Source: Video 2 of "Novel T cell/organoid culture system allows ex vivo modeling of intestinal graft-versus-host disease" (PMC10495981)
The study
The authors culture T cells from the mouse small-intestinal epithelium (intraepithelial lymphocytes, IELs) with small-intestinal organoids from the same strain (syngeneic) or a different strain (allogeneic), to study how T cells and epithelium interact in a graft-versus-host setting.

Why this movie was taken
It is the live imaging of IEL movement. CD3+-enriched IELs from C57BL/6 (B6) mice were labelled with Proliferation Dye eFluor 670 (red). Greyscale, apparently transmitted light, shows the organoids. Top row, "syn": B6 organoid; bottom row, "allo": Balb/c organoid. Left: images alone. Middle: TrackMate tracks of the T cells (yellow). Right: yellow outlines, apparently the area within 7 µm of the tracks, added up over time. Tracks and outlines are software overlays. Spinning disc microscope, 25X objective, day 1 of co-culture, one frame every 30 s for 45 min. Scale bar 50 µm. No clock is printed.

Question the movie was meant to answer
How do IELs move in syngeneic and allogeneic organoids, and do their speed or the area they cover differ?

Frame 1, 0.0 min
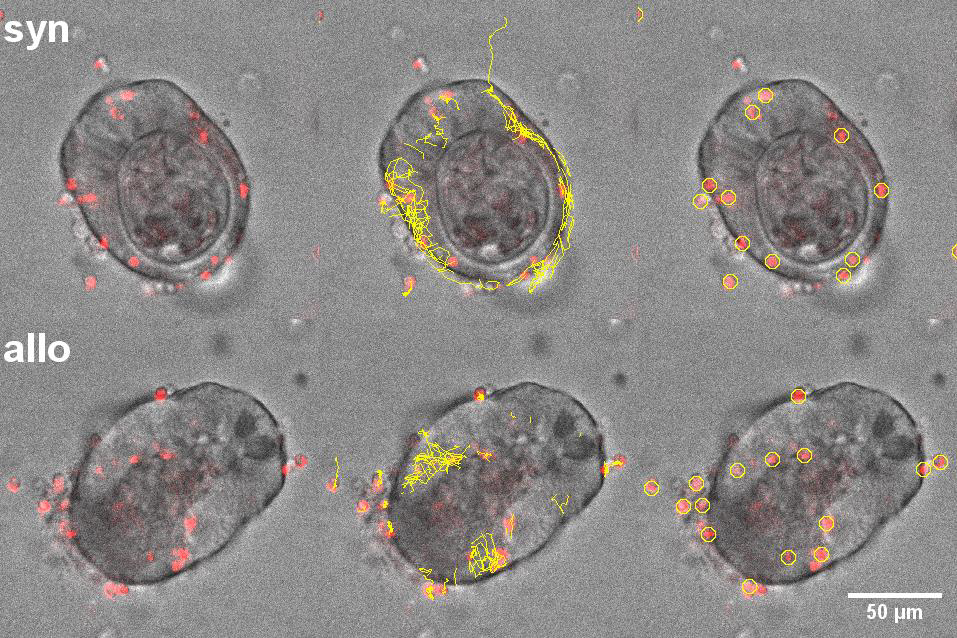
Small-intestinal organoids rebuild the gut lining as a closed epithelial sheet, with the apical side facing a lumen that collects shed cells and the basal side facing outward. In the intestine, IELs live between these epithelial cells, held partly by CD103 binding to E-cadherin, yet they crawl along and between them, so a few T cells can survey a large surface. Here dye-labelled B6 IELs meet either B6 epithelium or Balb/c epithelium with mismatched MHC (H-2b versus H-2d), testing whether allogeneic contact changes their speed or the area they patrol.

At day 1 both organoids have intact outlines. The syngeneic one has a distinct wall around a debris-filled lumen, and most of its IELs lie in or against that wall, suggesting they have entered the epithelium. In the allogeneic organoid the lumen border is less clear; some IELs overlie the interior, while others gather at or outside the basal edge. One optical view cannot fully separate cells within the epithelium from those above or below it.

The drawn tracks already span the recording: syngeneic paths follow the wall, while allogeneic paths form compact patches. The surveyed-area outlines still mark only starting positions, about a dozen cells in each organoid, so coverage cannot be compared yet.

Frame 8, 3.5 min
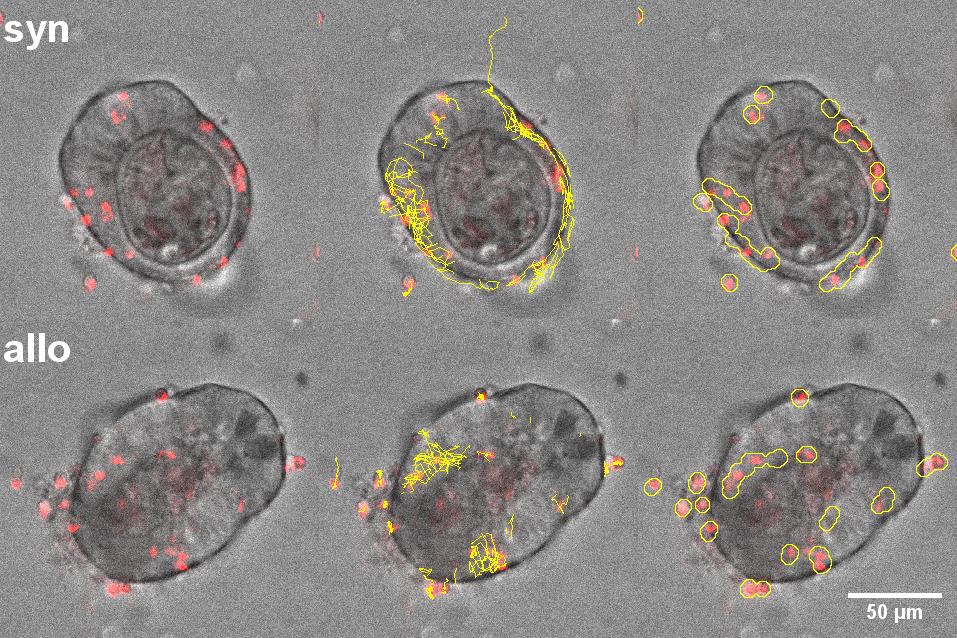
The IELs are patrolling actively, and location matters more than strain so far. In the syngeneic organoid, T cells along the wall crawl parallel to it: two near the lower wall move the same way around the circumference, the leading one by about 15 µm, or roughly 4 µm/min. Single starting circles have stretched and partly merged into strips along the epithelium. This is probably amoeboid crawling, with actin-driven protrusion and brief contacts with epithelial cells or matrix; the wall-following paths suggest that tissue structure guides it.

In the allogeneic organoid, two IELs over the upper interior also migrate, by about 10 µm, so mismatched epithelium does not arrest them all. Those at the outer edge barely move, as do most cells beside the syngeneic organoid, perhaps for lack of a permissive substrate or because they are less viable; one labelled cell above the syngeneic organoid is lost from view within a minute. Some cells appear or fade, probably by crossing the focal plane. Both epithelia remain intact.

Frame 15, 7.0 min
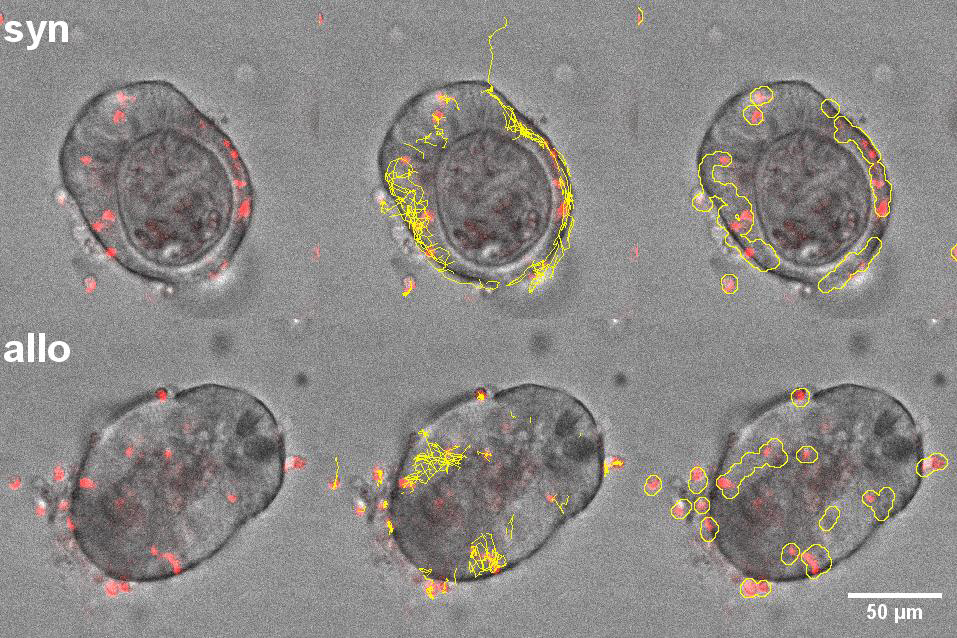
The syngeneic IELs keep patrolling, now in more than one mode. Along the thin side wall, several T cells move in the same direction in a loose file. The leader advances about 10 µm, and their surveyed areas join into a nearly continuous strip, suggesting that successive cells reuse the same narrow route. On the opposite, thicker side, one IEL climbs the wall by nearly 20 µm (about 5 µm/min) and then turns inward. Two others draw together within about a minute and stay close, perhaps pausing at a shared site or touching by chance. Paths are therefore not purely parallel to the wall: thicker epithelium probably offers more gaps to explore. The two IELs near the top barely shift.

In the allogeneic organoid, two interior IELs separate, one heading toward the basal edge, and another near the opposite side moves several micrometres. A lower cell stretches into an arc, consistent with squeezing or crawling. Peripheral cells remain nearly stationary. Coverage is growing faster in the syngeneic organoid, but the IELs' unequal placement could explain this as well as strain.

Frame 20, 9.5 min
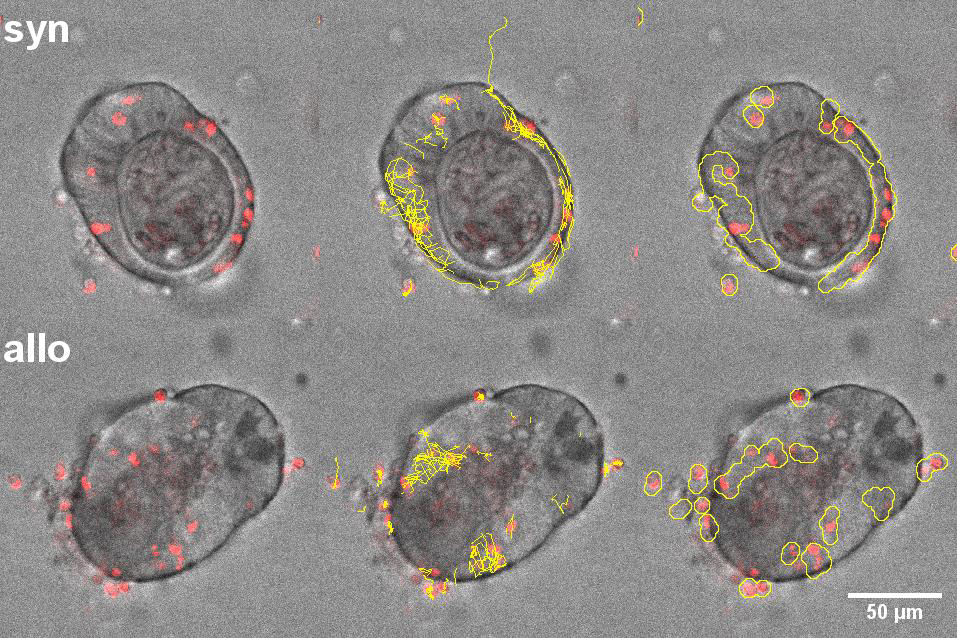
The syngeneic IELs now use the thin side wall as a two-way route, so the earlier impression of a single file moving one way was too simple. T cells at its upper end continue about 13 µm toward the top, while others farther down travel the opposite way. One elongated signal resolves within about a minute into two, most likely overlapping cells parting rather than a division; the leader ends roughly 15 µm ahead. This joins the side and lower surveyed areas into one ribbon. Opposing movement argues against a single strong gradient and fits back-and-forth patrol in a confined layer. On the thicker side, the paired IELs remain in contact and add little coverage, while their neighbour fades, probably leaving focus.

In the allogeneic organoid, an IEL appears over the lower interior and moves about 7 µm within 90 seconds, comparable in speed to syngeneic cells. The lower arc-shaped signal becomes compact spots, consistent with rounding or separating cells. Peripheral cells stay put, and allogeneic coverage remains patchy.

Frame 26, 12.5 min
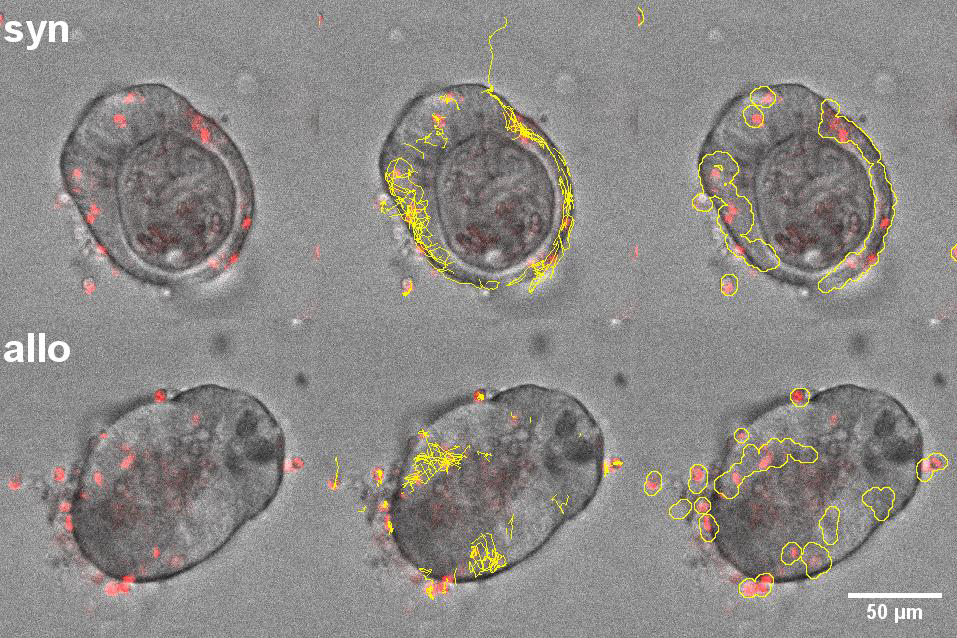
The syngeneic IELs now mostly re-patrol epithelium they have already covered, so movement continues while new area is added slowly. On the thicker side, the paired T cells separate at about 11 min and travel opposite ways along the wall, ending roughly 20 µm apart. Their contact was therefore transient, not a stable conjugate. A neighbouring IEL shifts several micrometres toward the basal edge. Along the thin wall, the downward-moving T cells continue toward the lower end inside the existing strip, while those at its upper end converge, linger for a minute or two and then elongate along the wall. Such crowding may simply reflect queuing in a narrow space.

In the allogeneic organoid, the upper interior IELs spread into a short chain, joining two surveyed patches, and another appears near the basal edge at 12.5 min. A lower interior cell disappears between 11 and 11.5 min and its neighbours dim, probably by moving out of focus, so tracking may underestimate coverage here. Peripheral cells remain static, and neither epithelium shows visible damage.

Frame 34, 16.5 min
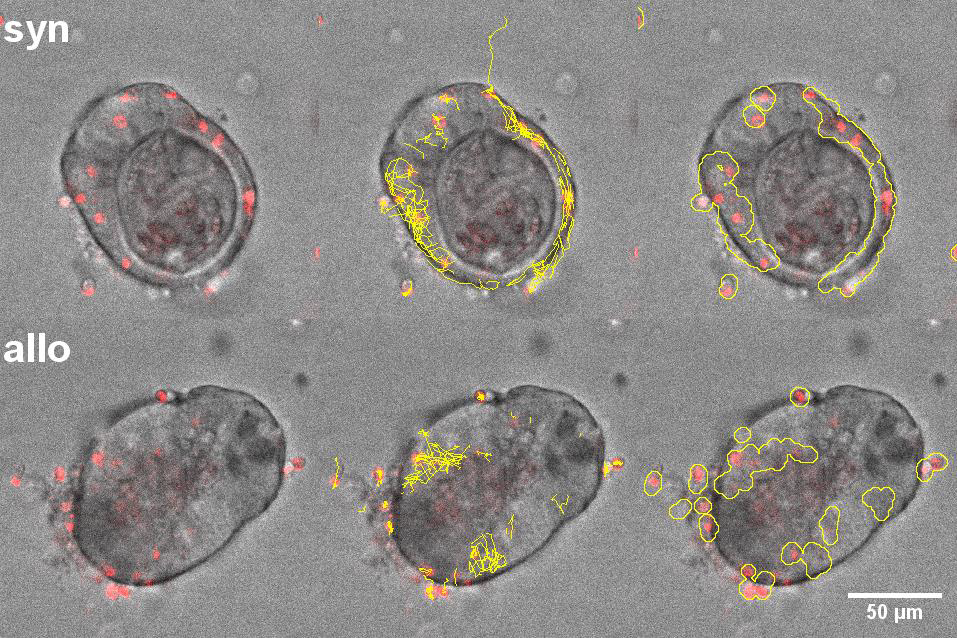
The syngeneic IELs disperse again from the crowded upper thin wall, so that gathering, like the earlier pairing, was temporary. One T cell travels about 20 µm to the top of the organoid, opening new surveyed epithelium, while two remain behind, spaced along the wall. Farther down, separate IELs draw together at mid-wall by 16 min, and another in the lower opposite wall advances roughly 14 µm along the circumference. Repeated meeting and parting probably reflects traffic in a narrow layer, although brief T cell contacts cannot be excluded.

Near the lower thin wall, two IELs elongate; by 16.5 min one lies at or just beyond the basal edge beside a bright refractile body. It may be leaving the epithelium, but a change in depth is also possible.

In the allogeneic organoid, most upper interior IELs dim, leaving one clear, and another becomes visible at the lower basal edge. Coverage grows by only about a tenth in both organoids over these four minutes, and in the allogeneic one cells also leave the focal plane, so this cannot be read as allogeneic arrest. Peripheral IELs stay put.

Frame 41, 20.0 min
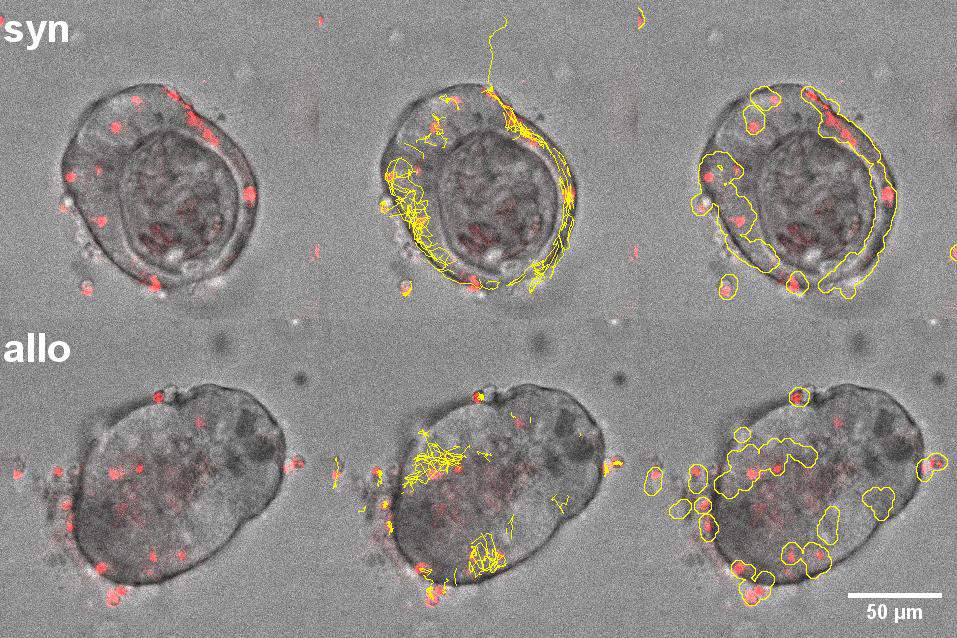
The syngeneic IELs crowd back into the upper thin wall: cells spaced out at 16.5 min form a chain by 18 min, lengthen along it from about 18.5 min and lie almost end to end by 20 min. Such stretching fits T cells squeezing along a narrow layer, and it adds little new area. On the thicker side, one IEL lingers until about 18 min, then climbs roughly 12 µm along the basal edge, so patrol alternates between pauses and runs. Another becomes visible at the bottom at 17 min and stays, while the nearby lower-wall cell is lost between 18 and 19 min, either by joining it or by changing depth. The IEL beside the refractile body fades, so its possible exit remains unproven.

In the allogeneic organoid, an upper interior IEL stretches at about 17.5 min and its signal then shifts roughly 10 µm inward; two compact cells lie there by 20 min. Over the lower interior, one signal fades as another brightens about 14 µm nearer the basal edge between 18 and 20 min, either one running cell or two crossing the focal plane. Mismatched epithelium therefore still permits active migration, mostly within previously surveyed patches, while peripheral cells stay put.

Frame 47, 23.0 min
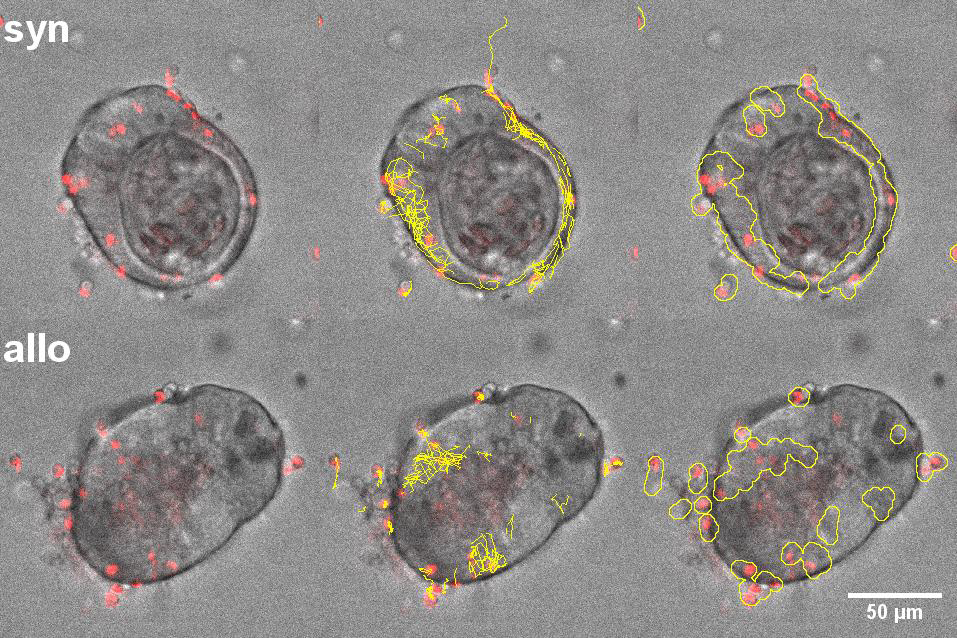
An IEL now appears to be leaving the syngeneic epithelium. At the top of the thin wall, T cell signal reaches the basal boundary at about 21.5 min and extends several micrometres beyond it by 23 min, still aligned with cells inside. This sideways shift is stronger evidence of exit than the earlier fading cell, although complete detachment is not yet visible. The cells probably squeeze through a narrow opening as the wall crowd thins into separate cells. If so, the epithelium is permissive in both directions.

Elsewhere, the bottom IEL runs about 19 µm along the circumference (roughly 6 µm/min), joining its area to the lower-wall strip. Another comes about 12 µm the opposite way to meet it, again showing two-way patrol.

In the allogeneic organoid, an upper interior signal shifts over 10 µm toward the basal edge within its existing patch. Another IEL appears briefly near the opposite edge, adding a small area, then dims, probably through a depth change. Peripheral cells remain largely static.

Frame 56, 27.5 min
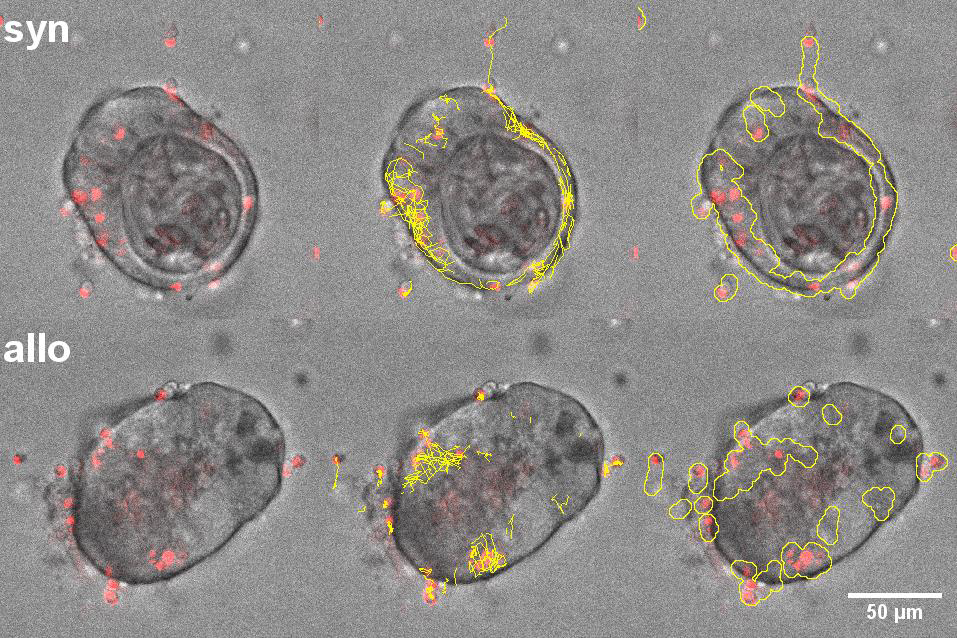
One IEL has now clearly left the syngeneic epithelium, confirming the suspected exit, and a second is starting through the same point. The first pulls away from the basal boundary from about 24 min, covers roughly 12 µm in two minutes, then slows to 1–2 µm/min about 24 µm from the organoid. A nearby unlabelled round body shifts outward over the same minutes, so drift within the surrounding matrix may carry the T cell as well as, or instead of, its own crawling. From about 25.5 min the second T cell's signal stretches across the boundary and a rounded cell body bulges outside, as expected of a cell squeezing through a narrow gap. No lasting opening is visible in the wall, and the upper thin-wall crowd has largely dispersed or left focus.

Other IELs stay in patrol mode. In the thicker wall, T cells from above and below converge into a loose group by 27.5 min. One that becomes clear at the bottom at 24.5 min creeps along the circumference, closing the gap between the surveyed strips.

In the allogeneic organoid, lower interior IELs gather into a compact cluster by about 26–27 min and merge two surveyed areas, while a nearby edge cell disappears. The cluster could reflect contact, shared attraction or overlap in depth; no epithelial killing is visible.

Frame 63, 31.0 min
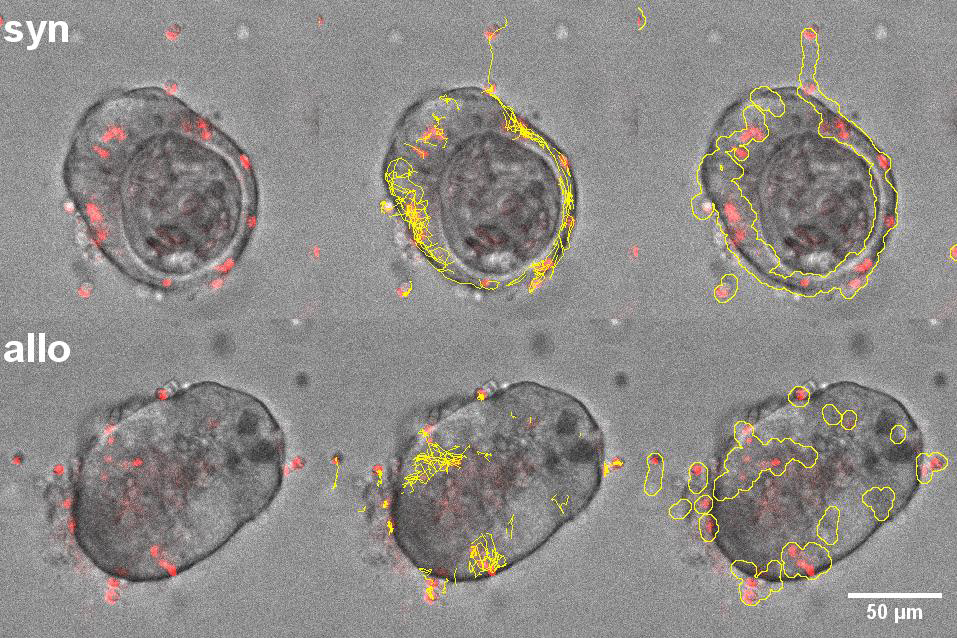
A second IEL has now crossed the syngeneic basal boundary. At the exit point, signal that straddled the edge lies outside it by about 29 min, and the cell then sits rounded on the basal surface without following the first, which moves only about 5 µm farther out. Two T cells leaving in turn at one spot suggests a weak point or gap there, though the movie does not show what it is.

Inside, IELs extend patrol into the thick upper epithelium, the main stretch still poorly covered. A second T cell becomes visible beside the resident one at about 28.5 min and a third by 29.5 min. They form a short chain by 30 min, and by 31 min signal has shifted toward the thick-wall route, so the surveyed areas join. In the lower thick wall, the loose group condenses into elongated, nearly touching cells. On the thin wall, one IEL runs about 10 µm downward while others reappear above it, probably returning to focus. Lower down, a clump brightens and then separates by 31 min, another transient meeting.

In the allogeneic organoid, the lower cluster opens up, and one IEL stretches to the basal edge without visibly crossing it. That cluster was therefore not a fixed attachment to a target. A faint IEL adds a small upper area around 30 min, then fades.

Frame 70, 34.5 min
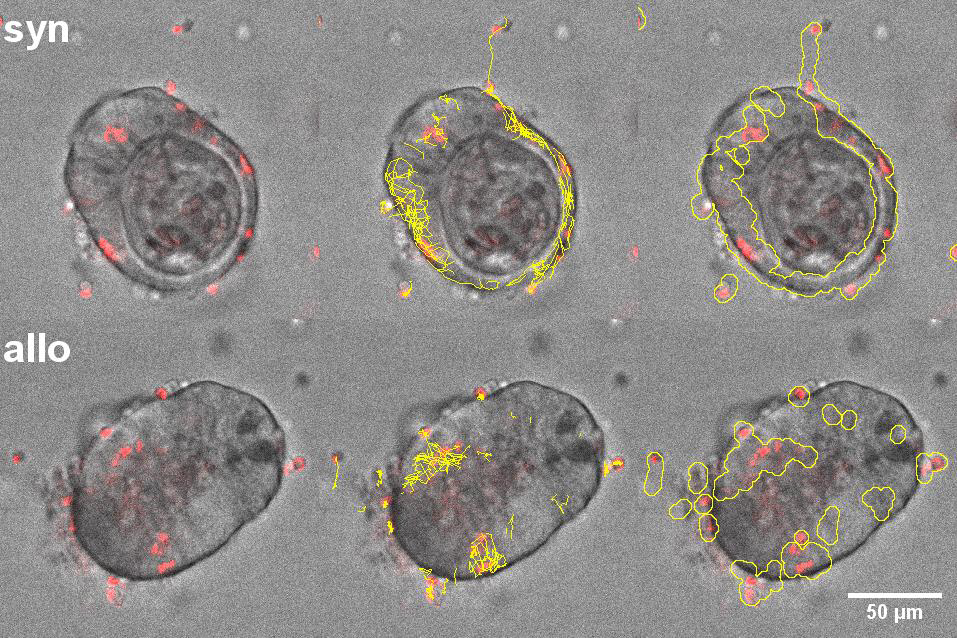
The syngeneic IELs are again redistributing within epithelium they have already covered, so movement continues while the surveyed area hardly grows. In the lower thick wall the loose group breaks up: from about 33 min one elongated T cell slides several micrometres along the basal side toward the bottom while its companions fade, probably changing depth. Along the thin wall, one IEL leaves the lower clump and moves upward as another edges down, narrowing their gap from nearly 30 to about 15 µm, while their former neighbour stays rounded at the basal edge. At the upper end, signal spreads toward the exit point, but no third cell crosses, and the second one stays rounded on the basal surface. The upper thick-epithelium cells draw back into a compact cluster, so their reach toward the thick-wall route was brief. The first escaped IEL drifts only a few micrometres.

In the allogeneic organoid, the stretched lower IEL withdraws from the basal edge and signal beside it shifts inward, adding a small area. That weakens the case for an attempted exit there. Upper interior IELs form a short chain inside their old patch, so mismatched epithelium still permits movement.

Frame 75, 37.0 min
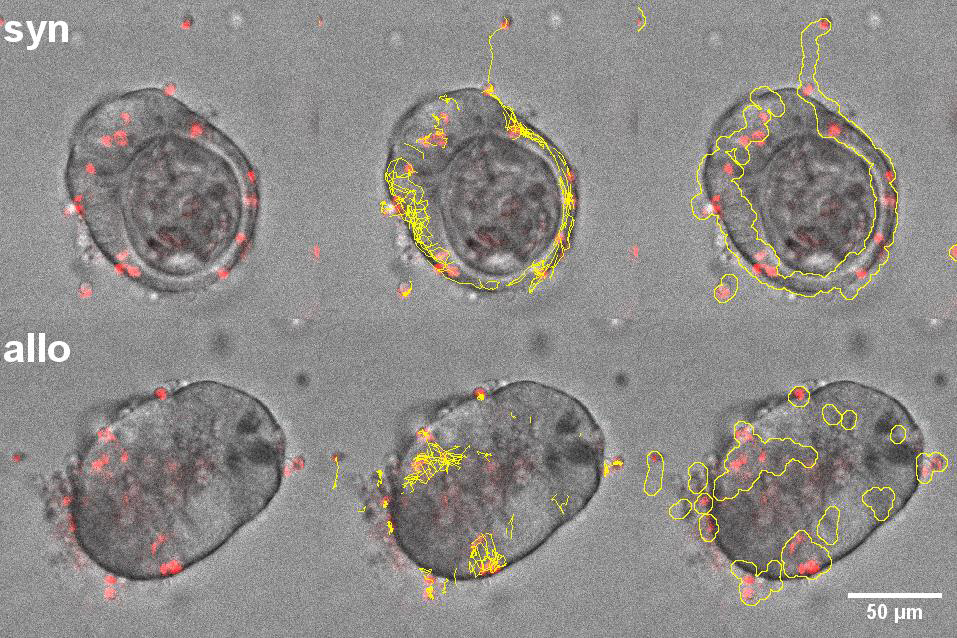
A syngeneic IEL now appears to move back into the epithelium from its basal side. The T cell that had stayed rounded at the lower thin-wall edge holds still until about 36 min, then shifts roughly 10 µm in a minute and lies in line with the wall. Its sudden start after a long pause fits active crawling and makes a loss of viability unlikely, although sliding along the basal edge or a depth change could look similar. If it did enter, traffic across the basal border runs both ways; the escaped IEL still drifts about 5 µm farther out.

Other syngeneic IELs spread out: the upper thick-epithelium cluster opens into three cells, another becomes clear in the thick wall below it, and the elongated lower signal resolves into two. Nearly all of this retraces surveyed tissue.

In the allogeneic organoid, the lower IELs close up around 35.5 min, then part, leaving bright, compact signal at the basal edge without a visible crossing. Upper interior signal shifts toward the edge cell. Contact there remains brief and mobile, with no visible epithelial damage.

